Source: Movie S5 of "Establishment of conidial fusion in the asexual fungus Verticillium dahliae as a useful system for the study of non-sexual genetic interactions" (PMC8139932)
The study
The authors set up assays and live-cell imaging for conidial anastomosis tubes (CATs), thin bridges that can form between asexual spores (conidia) and germinated spores (germlings) of the asexual fungus Verticillium dahliae. They examine how these form, which conditions and genes matter, and what happens in the interacting cells.

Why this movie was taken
It is a self-pairing. Conidia of wild-type isolate Ls.17 (no fluorescent label) were mixed with conidia of an Ls.17 strain expressing sGFP throughout the cytoplasm (green), and incubated in water. Left panel: GFP fluorescence alone. Right panel: the same field, GFP overlaid on the transmitted-light image. Widefield epifluorescence; the printed clock runs from 5 to 40 min over 8 frames, about 5 min apart. What clock zero marks is not stated for the movie. No scale bar is visible in the frames supplied.

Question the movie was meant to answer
How is the cytoplasmic GFP distributed between the labelled and unlabelled partners over time, and does that distribution change or stay the same?

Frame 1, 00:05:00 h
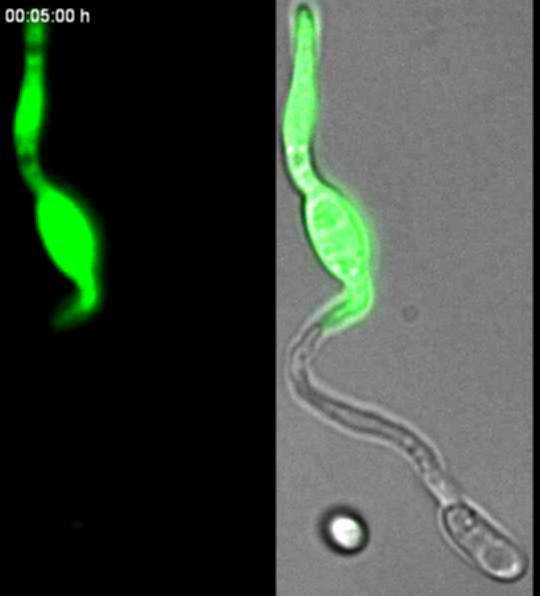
Two genetically matched *Verticillium dahliae* germlings are joined end to end, but so far only one contains detectable sGFP. The labelled conidium has grown a long tube from one pole and a short, bent one from the other. The short tube meets the long, winding tube of the unlabelled conidium, giving what looks like one continuous bridge.

In other filamentous fungi, conidial anastomosis tubes home toward each other by chemical signalling, adhere, dissolve the walls between them and fuse their membranes. The cytoplasms then mix and resources can be shared. Free sGFP is small and soluble, so it should spread through an open pore within seconds to minutes, making it a test of cytoplasmic continuity that transmitted light alone cannot provide.

Here sGFP fills the labelled cell, apart from dim patches in its long tube that are probably vacuoles or other organelles excluding the protein. It fades out near the junction, while the partner's tube and conidium stay dark despite their visible granular contents. The cytoplasms therefore appear separate. The tubes may be attached but unfused, fused moments ago, or fused and then sealed by a septum or plug; one frame cannot tell these apart. A trace of transfer below detection is also possible.

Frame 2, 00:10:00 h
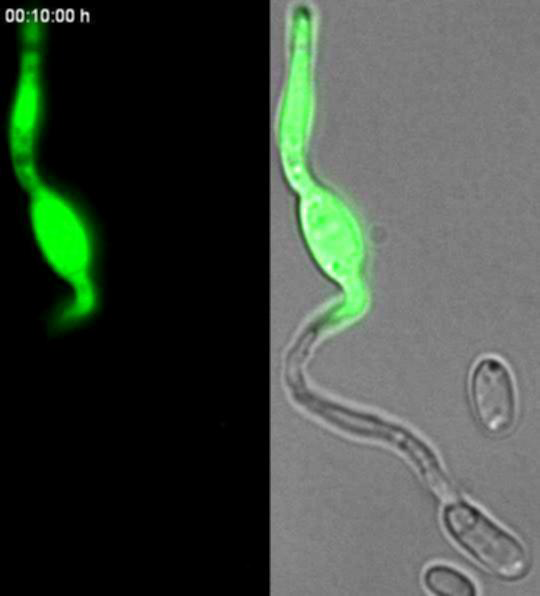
The two cytoplasms remain separate: after five more minutes, sGFP still fades out at the junction and the partner's tube and conidium show no detectable signal. A freely open pore should have let this soluble protein well into the partner's tube by now, so the idea that they had fused just before the first frame loses ground. Attachment without fusion, or a pore that is closed or very restricted, fits better.

Both cells still look intact. Small inclusions have shifted in the partner, and the dark, probably vacuolar patches in the labelled cell's long tube have rearranged, suggesting that their contents are still mobile. Neither tube has clearly lengthened.

The labelled cell's short tube now looks slightly dimmer than its conidium, with a faint line at the neck between them. This could be a septum, but a small focus change could also produce it. The two unlabelled conidia newly in view have no visible tubes or contact with the pair.

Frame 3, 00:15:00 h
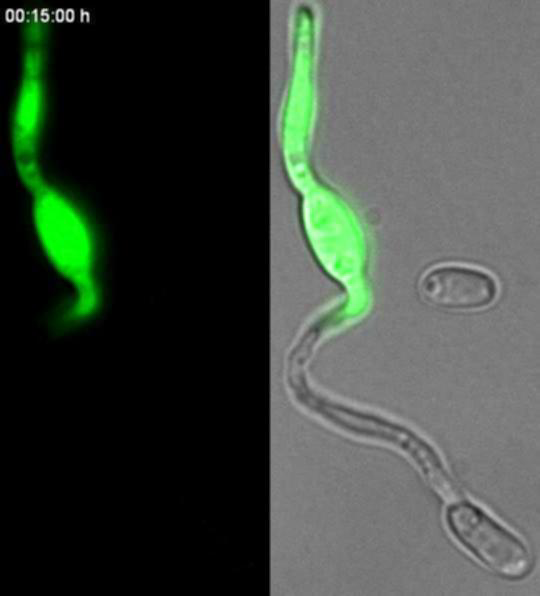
The two germlings remain firmly attached without detectably sharing soluble cytoplasm. sGFP still fades out at the same place near the junction, and the partner's tube and conidium stay dark. This boundary has now held for ten minutes, which makes a delayed spread through an open pore still less likely. It cannot distinguish tubes that never fused from a connection that has been sealed.

The loose conidia have drifted or turned, while the pair keeps its shape across the junction. That supports real adhesion between the tubes rather than chance overlap.

In the labelled cell's long tube, the sGFP-excluding patches have rearranged again, with one now more distinct near the conidium. Vacuoles moving or merging would explain this, though a focus change could contribute. The faint line at the neck of the short tube persists in the same place as a dip of only a few per cent. A fixed position suits a thin septum, but a dark granule lying beside it in transmitted light could also displace a little sGFP, so this remains a guess. Neither tube has visibly lengthened.

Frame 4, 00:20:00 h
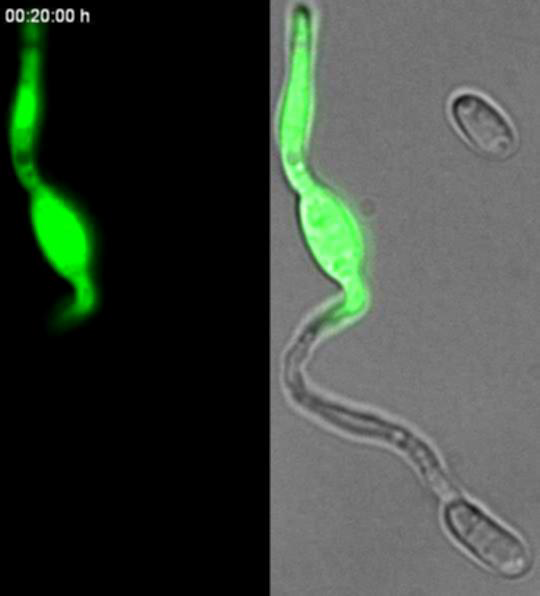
The pair still shows no detectable mixing of soluble cytoplasm. sGFP stops near the same junction, and the partner's tube and conidium remain dark, so the boundary has now lasted fifteen minutes. Whatever separates the cells, whether unfused walls and membranes or a sealed pore, appears stable on this timescale. The dark partner is the better evidence here: the labelled conidium looks saturated, which could hide a small loss of sGFP.

Both cells probably remain alive. The labelled cell retains its soluble protein, which argues against a large membrane rupture, and small inclusions have shifted modestly in the partner's tube near its conidium.

In the labelled cell's long tube, the main sGFP-poor patch has stayed near the conidium and become more distinct. It coincides with a rounded body in transmitted light, strengthening the case for a vacuole, although focus may contribute to its sharper outline. Neither tube has measurably lengthened.

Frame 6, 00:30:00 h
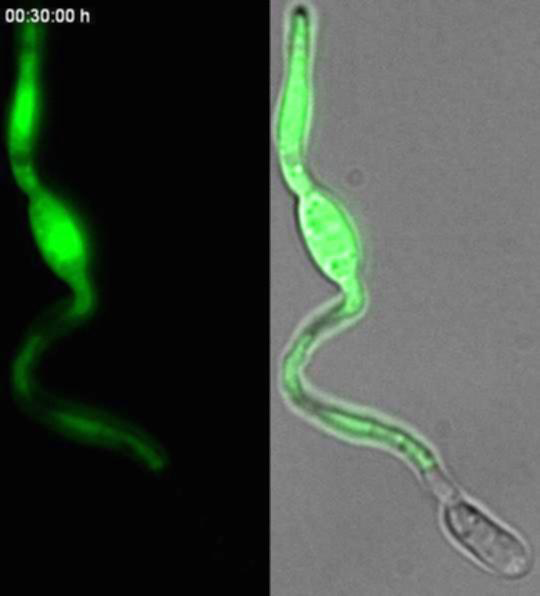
The two cytoplasms have now become continuous. At 25 min the partner was still dark, so the separation lasted at least twenty minutes; by 30 min sGFP had crossed the junction and filled most of the partner's long tube, a stretch more than twice the length of its conidium. Since the tube was already there and has not grown, the protein moved into existing cytoplasm. The likeliest cause is membrane fusion opening a pore, followed by diffusion, perhaps helped by flow. This corrects my reading of the barrier as stable; attached but unfused tubes now fit best, though reopening of a sealed pore is not excluded.

sGFP ends abruptly about half a conidium length short of the partner's conidium, which stays dark. The stop coincides with the border between the granular tube and a pale, granule-free stretch that was already there before fusion. That suggests a septum with a closed or plugged pore rather than a diffusion front, but I cannot resolve a cross-wall clearly. Dim stretches within the tube are probably vacuoles or out-of-focus parts.

The donor pays for this unevenly: its short tube has lost almost half its signal since 25 min and its conidium is clearly dimmer, while its long tube has changed little. Bleaching or a display change should have dimmed all three, so most of the loss is probably export to the partner. The long tube may be cut off from the conidium by a septum at its base. Both cells keep their shape, with no sign of bursting.

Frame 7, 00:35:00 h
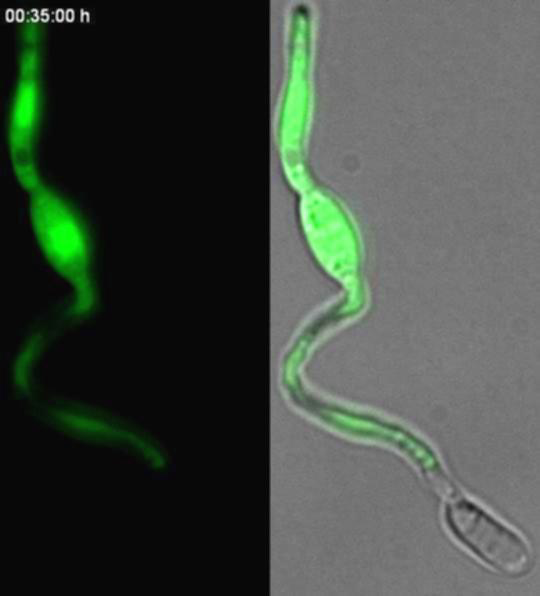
The fused pair shows little new spread and keeps an unequal distribution: sGFP still occupies the partner's tube and ends at the same place short of its conidium, which remains dark. A diffusion front would have moved on in five minutes, so this strengthens the case for a closed or plugged septum there, although no cross-wall is resolved. Such closure need not mean injury: in other ascomycetes, Woronin bodies plug about 5-13% of septal pores in unwounded hyphae (PMC5745230). Fusion has so far probably joined the donor to one compartment of the partner, not to the whole germling.

The recipient tube remains much dimmer than the donor. A narrow fusion pore could cause this, as could large vacuoles that leave only a thin layer of labelled cytoplasm. The dimmest stretch spans the junction and includes the end of the donor's own short tube, which carried more sGFP before fusion than it does now. A vacuole there, or loss of its labelled cytoplasm to the partner, would explain that.

The donor's conidium and long tube have both dimmed by about a tenth and the partner's tube by somewhat more, so this step gives no clear evidence of further net transfer; bleaching or display could account for much of it. The donor's probable vacuole remains distinct. Contents of the partner's conidium look rearranged, though focus may contribute. Neither cell shows collapse.

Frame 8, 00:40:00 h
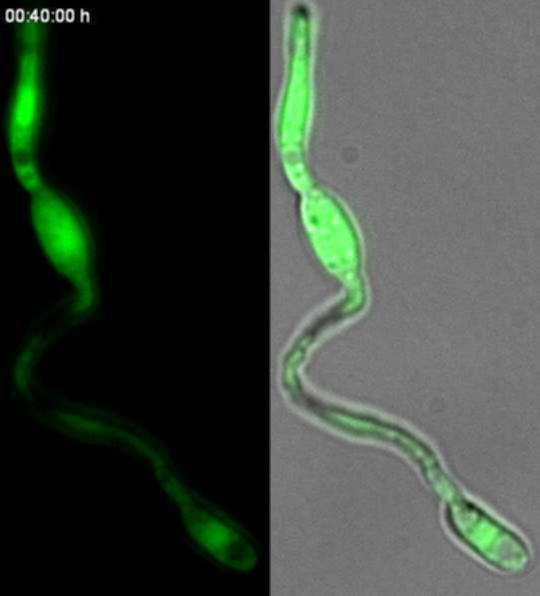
The barrier near the partner's conidium now appears to have opened: sGFP has crossed the pale stretch of tube and passed through the neck into the spore, making soluble cytoplasm continuous from the donor's conidium to the partner's. The abrupt hold, then filling within five minutes, suggests a septal pore that was plugged and then reopened, though no cross-wall or plug is resolved.

The newly filled spore draws on the whole connected chain. The partner's tube has dimmed by about a third, and the donor's conidium and short tube have dimmed again, by roughly 15% and 25%. Together these two donor parts lost more signal than the partner's tube did, so the fusion pore probably remains open and is still passing sGFP. The donor's long tube has not dimmed over the same five minutes. That argues against bleaching as the cause and supports a barrier, perhaps a septum, between that tube and its conidium. The partner's conidium outshines its tube partly because it is thicker.

A rounded body in the far end of the partner's conidium excludes sGFP, probably an intact vacuole. Both cells keep their shape and soluble protein, so the fused pair shows no sign of lysis, as expected for a compatible self-pairing. The record is short, however: in incompatible V. dahliae pairings, cell death began 10-120 min after fusion (PMC8385987), and here at most 15 min have passed since mixing was first possible.

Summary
Conidial anastomosis tubes make two separate *Verticillium* germlings into one connected unit, and soluble sGFP reports when their cytoplasms join. From 5 to 25 min, the labelled donor and its genetically matched partner were attached tube to tube, but sGFP stopped near the junction and the partner stayed dark. Between 25 and 30 min, sGFP entered the partner's existing long tube, most likely because membrane fusion opened a pore, although reopening of a sealed pore remains possible. At 30 and 35 min, sGFP ended abruptly about half a conidium length short of the partner's conidium, suggesting a closed or plugged septum. By 40 min it had passed the neck and filled much of that conidium, except for a rounded, probably vacuolar body. The partner's tube, the donor's conidium and the donor's short tube all dimmed as it filled, while the donor's long tube did not. Connection therefore came in two steps, at the junction and then near the partner's conidium, and drew mainly on the donor's conidium and short tube. Neither tube clearly lengthened, and both cells kept their shape and soluble protein, with no sign of lysis in the short time after mixing.

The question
The distribution changes: sGFP is confined to the donor through 25 min, occupies most of the partner's tube at 30 and 35 min, and reaches the partner's conidium at 40 min. The movie answers this clearly for this pair; 25, 30, 35 and 40 min are the decisive frames. It answers only partly how evenly the cytoplasm is shared. The donor remains brighter than the recipient tube at 40 min, but early saturation, display differences, cell thickness and vacuoles prevent a reliable concentration comparison, and a black level set at zero before 30 min could hide a trace of earlier transfer. The final distribution is unknown because recording ends just after the last transfer. Any return flow of unlabelled cytoplasm is invisible.

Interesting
First, sGFP paused short of the conidium's neck for at least five minutes before entering. A regulated septal plug could limit what a fusion partner shares. I am confident of the pause, but only moderately of a septum. Staining walls with calcofluor white and imaging every few seconds, with a tagged Woronin-body protein, would test this.

Second, the donor gave up sGFP unevenly: from 25 to 40 min its short tube lost about two thirds of its signal and its conidium dimmed at each step, while its long tube kept most of its own. A septum at the base of the long tube could keep that compartment out of the exchange. I am fairly confident of the unequal loss, but only moderately of a septum. Bleaching the donor's conidium and watching whether the long tube refills it, with wall staining, would test this.

Third, the tubes stayed attached for at least 20 min before detectable mixing. Wall removal or membrane fusion may be the slow step. I am confident of the delay, but not of its cause. Wall and membrane dyes, with opposite cytoplasmic labels in each partner, could time these steps.

